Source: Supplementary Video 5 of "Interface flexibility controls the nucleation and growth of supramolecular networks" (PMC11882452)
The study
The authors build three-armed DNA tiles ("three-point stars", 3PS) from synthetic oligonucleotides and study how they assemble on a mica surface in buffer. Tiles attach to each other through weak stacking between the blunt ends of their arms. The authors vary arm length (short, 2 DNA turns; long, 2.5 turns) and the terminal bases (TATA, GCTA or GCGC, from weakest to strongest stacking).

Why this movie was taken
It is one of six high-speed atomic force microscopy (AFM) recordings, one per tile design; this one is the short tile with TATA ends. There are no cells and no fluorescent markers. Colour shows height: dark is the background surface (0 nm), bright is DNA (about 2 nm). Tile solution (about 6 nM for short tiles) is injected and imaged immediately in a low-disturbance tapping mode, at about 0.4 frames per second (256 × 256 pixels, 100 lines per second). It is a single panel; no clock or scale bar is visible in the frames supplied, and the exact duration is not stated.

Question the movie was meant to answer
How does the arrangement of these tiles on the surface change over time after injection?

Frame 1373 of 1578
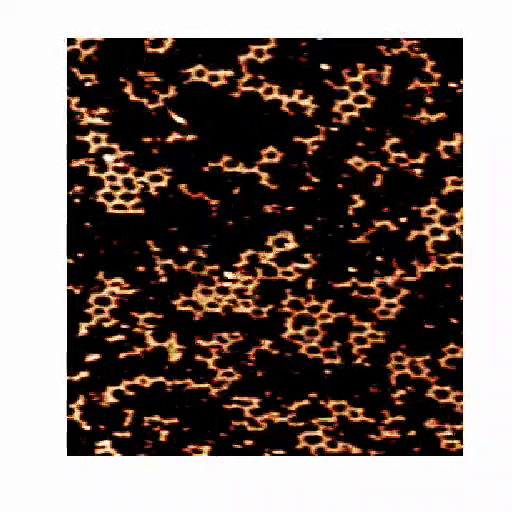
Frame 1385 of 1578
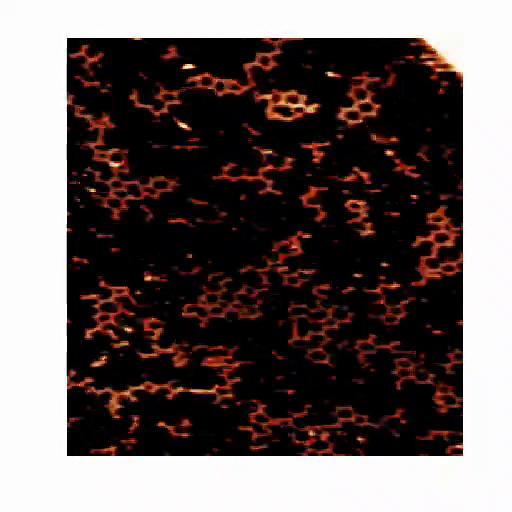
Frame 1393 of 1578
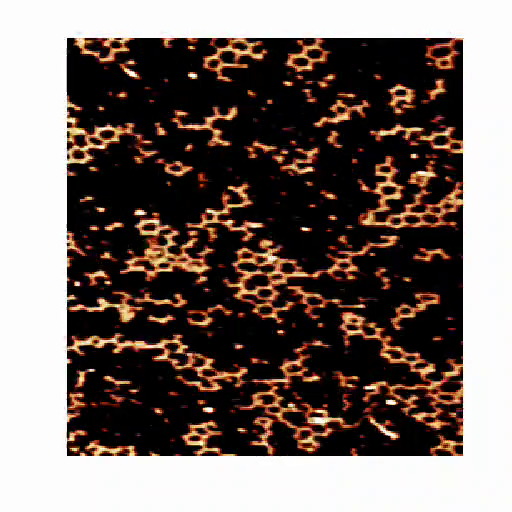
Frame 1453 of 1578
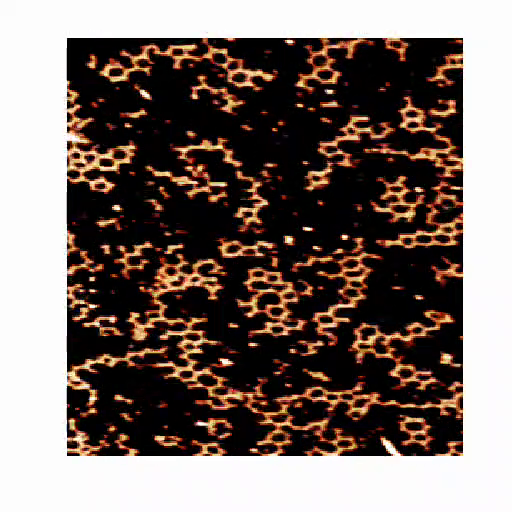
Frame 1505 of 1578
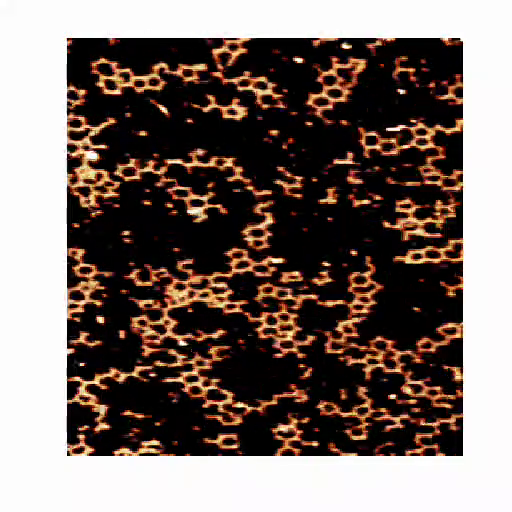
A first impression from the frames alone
A thin chain persists for minutes while better-bonded ringed patches nearby open and re-close. Seen: a long chain with only a few small rings recurs at the same place relative to its neighbours in every sampled frame from 1351 to 1577 (about 9 minutes at the stated rate). It changes its ends and links, while the multiply bonded central patch above it repeatedly loses and regains walls. The notes explain stability by ring closure and shared walls, which predicts that a singly linked chain should be among the first things lost. Inference: the chain may be pinned to the mica, renewed in place by fast end-to-end exchange, or favoured by lying along the scan lines. The identity of its tiles cannot be followed.

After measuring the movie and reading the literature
One DNA-tile chain lasts unusually long
In a film of weakly sticking DNA tiles, singly linked chains are on average lost sooner than closed rings, but a short stretch of one chain stayed in place about as well as the ringed patch nearby, for reasons that were not tested.

The cause is untested: there is no rotated scan, tiles cannot be identified, and chains held at both ends were not compared with chains held at one. What follows is one chain in one movie, plus a class comparison in five AFM movies.

The chain is there. A registered montage of 91 scans shows the lower-left strand from about frame 1306 to the end. Its left 50 px are intact in 55 of 62 scans after 1393, and the 7 exceptions look like the field edge passing through the box. Earlier, 3 of 26 scans show a gap. The right part is not constant: the longer trace is open in 20 of 62 later scans and 19 of 26 earlier ones. So a short stretch persists, not the whole chain.

Ring closure still goes with stability. I classed DNA backbone by the number of closed rings it borders and asked whether DNA was still there later, against local chance. In 6 of 6 segments from five movies, shared walls outlast ring edges, which outlast singly linked backbone, loose ends and small pieces, at every lag from 7.5 to 120 s. At 240 s the full order holds in only 2 of 5 segments. Registration of Video 6 is poor.

This chain is a high-lasting exception. Its singly linked part survives 0.87 at 240 s, against 0.68 elsewhere, 0.78 for singly linked parts inside the central patch, 0.85 for central ring edges and 0.81 for walls. It matches the central patch rather than beating it. The top 2 of 13 few-ring boxes lie on it, but they overlap, two more boxes on it reach only 0.45 and 0.42, and other blocks of the field do as well. Few-ring boxes in Videos 3 and 4 reach 0.84 and 0.90. Selection of a lucky survivor is a serious rival.

The chain moves less than other singly linked parts (1.01 against 1.41 px), though ring edges move as little (1.08), and it is brighter (186 against 162). I infer held ends, small rings or pinning at 0.50, an ordinary upper tail at 0.40, and a scan effect at 0.10. Singly linked survival does not depend on direction in the late part of this movie, but ring edges at 240 s lean to horizontal.

The paper describes ring stabilisation and polygon turnover without lifetimes; I did not open Figs 1, 2, 4, 5 or Supplementary Fig. 10. The nearest opened paper is the source itself; the survival numbers are what is left as new, and they are expected. Seconds assume one scan per video frame, which I could not verify.

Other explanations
1. Upper tail plus selection (0.40). For: chosen for lasting; other blocks are as good (0.95 and 0.94 at 120 s; 0.94 and 0.92 at 240 s); few-ring boxes reach 0.84 in S3 and 0.90 in S4. Against: top 2 of 13 few-ring boxes are on this chain, though they overlap.

2. Scan-line alignment (0.10). Against: singly linked survival at 60 s is 0.77 horizontal, 0.79 oblique, 0.77 vertical in S5 late; S5 mid favours vertical. For: ring edges at 240 s in S5 late favour horizontal (corrected 0.70, 0.59, 0.53), as do ring edges in S3 (0.23, 0.22, 0.08) and singly linked parts in S6 at 60 s (0.45, 0.39, 0.36). Rotated scan not available, so not excluded.

3. Renewal in place by tile exchange: cannot be tested with these data; compatible with explanation 1 or the main one.

4. Unrelated chains forming there by chance: against, chance 0.37-0.40 versus observed 0.87-0.97 and near-continuous traces.

5. Registration artefact: against, steady drift path with correlations near 0.75 and the same local correction for all classes.

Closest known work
Nearest opened: PMC11882452 (source). Same movie; ring stabilisation and polygon turnover stated qualitatively. Left as new: survival numbers by bonding class, and one persistent chain stretch.
PMC9853508 (opened, passages): review of origami lattice dynamics, immobile tiles at high magnesium, defect annealing. Differs: origami, no chain against ring survival.
PMC11533158 (opened, few passages): DNA-mica interaction tuned, order and defect repair. Differs: no chain lifetimes in the passages seen.
Abstract only: PMC12058615, PMC4560778 (origami lattices by HS-AFM); PMC7496922 (HS-AFM tip can disrupt monodentate binding).

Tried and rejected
Chain outlasts the central patch: not kept. Raw survival is equal or lower at 7.5-120 s and only slightly higher at 240 s (0.87 against 0.85 ring edges and 0.81 walls; 229 chain pixels). Whole chain fixed: rejected, right part opens often. Chance reformation: rejected. Scan-direction effect: not supported for singly linked parts in S5, but ring edges at 240 s and S6 lean to horizontal, so kept as a rival. First survival run returned nothing and was rerun with lighter settings. S6 at 240 s not testable. Frame repetition could not be measured.

